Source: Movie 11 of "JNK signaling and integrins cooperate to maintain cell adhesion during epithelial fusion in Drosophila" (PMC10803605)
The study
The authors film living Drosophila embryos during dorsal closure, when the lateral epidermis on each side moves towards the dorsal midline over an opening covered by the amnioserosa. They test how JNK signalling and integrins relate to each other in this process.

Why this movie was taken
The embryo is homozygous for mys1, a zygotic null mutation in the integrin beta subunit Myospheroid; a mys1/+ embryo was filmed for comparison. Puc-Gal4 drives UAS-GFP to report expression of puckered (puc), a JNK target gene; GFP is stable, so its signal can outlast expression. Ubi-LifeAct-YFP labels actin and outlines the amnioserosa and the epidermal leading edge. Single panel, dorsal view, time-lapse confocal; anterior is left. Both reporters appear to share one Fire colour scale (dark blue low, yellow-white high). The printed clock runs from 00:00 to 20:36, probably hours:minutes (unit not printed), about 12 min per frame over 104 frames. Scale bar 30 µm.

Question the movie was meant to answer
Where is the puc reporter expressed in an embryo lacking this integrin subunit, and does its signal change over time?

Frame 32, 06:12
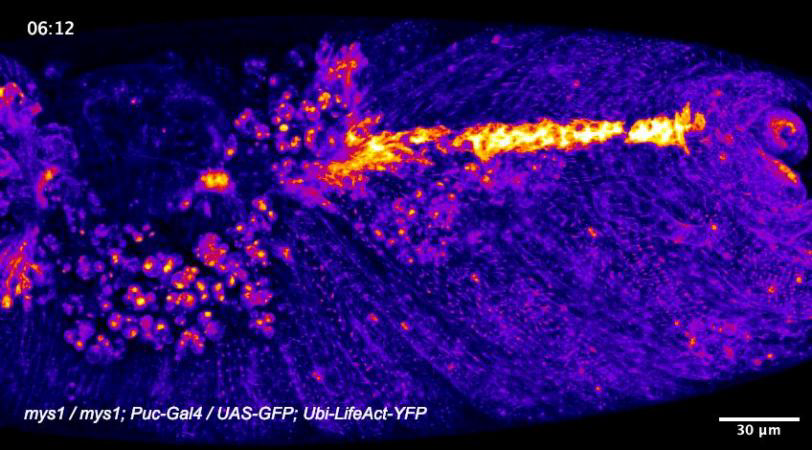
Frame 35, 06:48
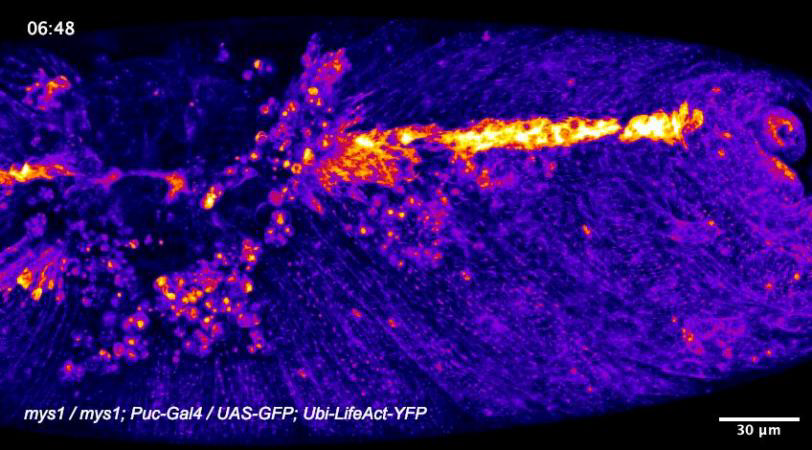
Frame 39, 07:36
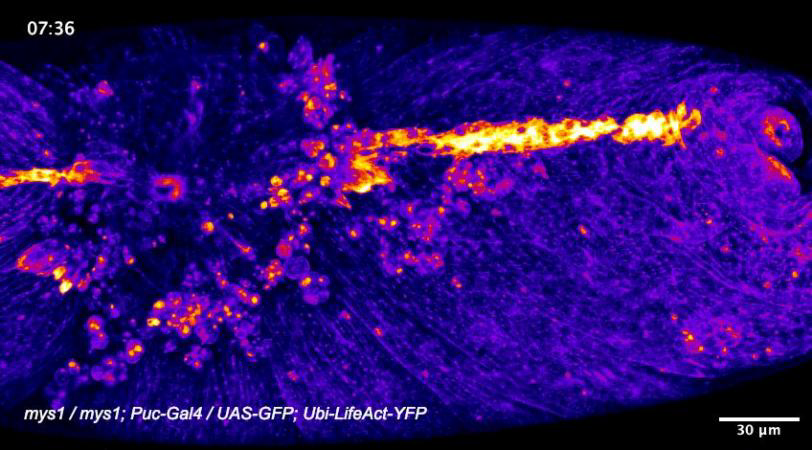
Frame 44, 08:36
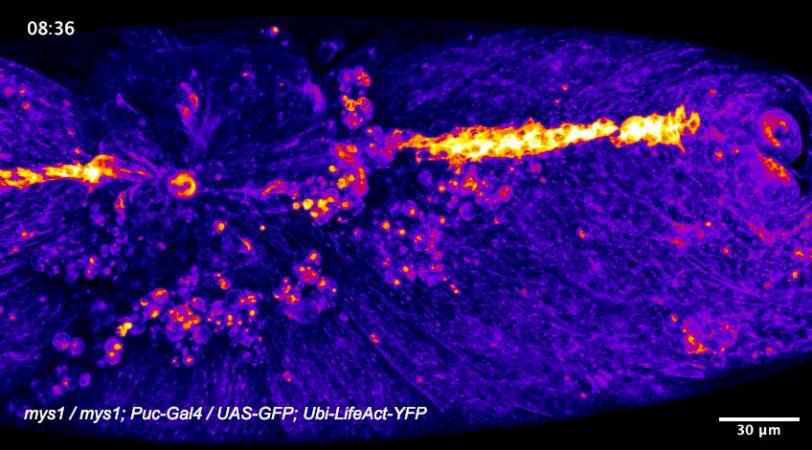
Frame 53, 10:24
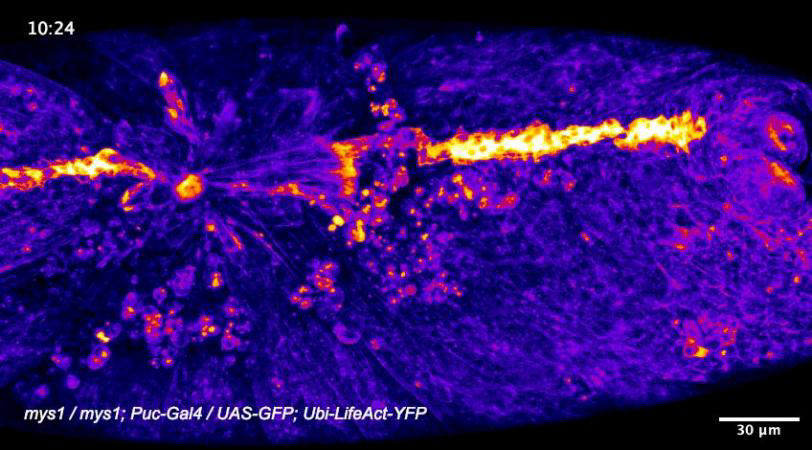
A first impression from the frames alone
The transverse free edge may be a detached piece of the seam rather than a newly induced wound margin. Seen: the seam's torn prong separates and rounds up at about 08:00 to 08:36. An arc of signal occupies the same place at 08:36 to 08:48, and by 09:24 to 10:24 it is a transverse band at the end of strands from the contractile mass. A faint strip links it to the seam. Inference: seam cells already loaded with stable GFP may have been incorporated into, or compacted along, the new margin. That would give a reporter-bright edge with no new JNK activity. It competes with the wound-induced puc reading in the notes, which treat prong loss as disintegration. Sampling every 12 minutes leaves cell identity uncertain.

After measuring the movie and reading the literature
Torn seam tip crumbles; bright edge forms beside it
In one fly embryo lacking an integrin, most of the torn tip of the closed back seam appears to break up and move away, while a bright edge forms a few micrometres to the side and grows brighter, so the edge is probably not mainly a piece of the old seam.

What cannot be tested comes first. Both reporters share one colour scale, there is no membrane marker or depth series, and the event occurs once in one embryo. Cell identity and the reason for brightening therefore stay open.

The front of the posterior seam splays, detaches and curls into an arc at frames 38-43. A transverse bright band is present nearby by frames 48-53, with a faint strip to the seam. The first reader proposed that the band is a detached piece of seam carrying old GFP.

Most measurements go against that. The prong's connected signal falls from 220k to 62k between frames 38 and 41. The first lasting band patch lies about 9 µm to the side of the arc. In a template-tracking test, 9 of 10 overlapping seed points on the arc finished outside the band at frame 52, and 1 finished inside; only 1 of 8 band points tracked back to the arc. An independent linker followed one body from the arc and three neighbours; all left.

Some measurements speak for a limited contribution. Five of eight band points trace back to a position occupied at frame 42 by a rounded body that had arrived from the left, and that body tracked forward into the band. A dim curve joins arc and patch at frames 44-45. Match scores sometimes fall to about 0.4. The upper corner of the band may therefore include older material.

The band then brightens from frame 46 to 58, by 2.1 to 5.7 times depending on threshold and 1.7 times without one, while the far seam is nearly flat. Contractile mass and flap rise too, whereas the anterior seam falls. I infer that the band is mainly the free edge of a sheet coming into view and brightening, at about 55%.

New puc expression is not shown. The paper reports that detached mys1 edges keep an actin cable (Figure 1), and its Supplementary Figure 3 shows ectopic LifeAct bundles, so actin is a serious alternative. The LifeAct-only mys1 movie has no such band, but its tear differs.

The paper says puc is lost at detached edges and kept where the sides meet; Supplementary Figure S4B shows the band without comment. Larval wounds induce puc at their margin. Sampling is 5 min in Methods and 12 min on the clock. Separate colours and photoconversion of the seam tip would decide.

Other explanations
A. Band is mainly the detached prong (first reader): about 10%. For: proximity, timing, 1 of 10 forward and 1 of 8 backward traces. Against: the rest, the offset, and rising signal. A projection need not conserve signal, so the rise is not decisive.
B. A minor contribution from prong, strip or the rounded body at (338,147) f42 seeds the upper band: about 30%. For: backward traces, strip continuity. Against: the lower band forms later, without a coherent source.
Remaining 5%: other.
Causes of brightening, not separable within the best reading: C. actin. Figure 1C/E reports that mys1 edges keep their actin cable after detachment, and Supplementary Figure 3 shows ectopic LifeAct bundles in mys1; Video 5, LifeAct alone, shows no such band but tears differently. D. Sheet rising into the imaged depth. E. New puc expression; consistent with the rise but not shown.

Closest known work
Nearest for the mechanism: PMC479041 (opened, passages): larval wounds induce puc-lacZ, strongest at the wound margin at 4 h. Same: possible puc at a wound edge. Differs: larva, normal integrin, needle wound.
PMC10803605 (source, opened): same movie; band visible in S4B, undiscussed; actin cable persists at detached mys1 edges.
PMC4220000 (opened, passages): epithelial disruption in crumbs embryos activates a JNK reporter and JNK-dependent death, dorsal cells protected; no tear or seam.
PMC4876545 (opened, passages): embryo wounds and closure share an actin cable; puc not covered in the passages returned.
Left as new: only a description of the prong's break-up and the adjacent band in one embryo. Searches 24, 25, 29, 30, 33 found no such report.

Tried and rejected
Prong as main source: 9 of 10 forward seeds and 7 of 8 backward points speak against it. Drift, saturation, display rescaling. Transfer of signal from sheet interior to band: both rise. My first statement that four tracked bodies came from the arc was too broad: one starts on the arc. Component integrals after f56 not used because band and strand merge. A generic actin edge is not rejected.

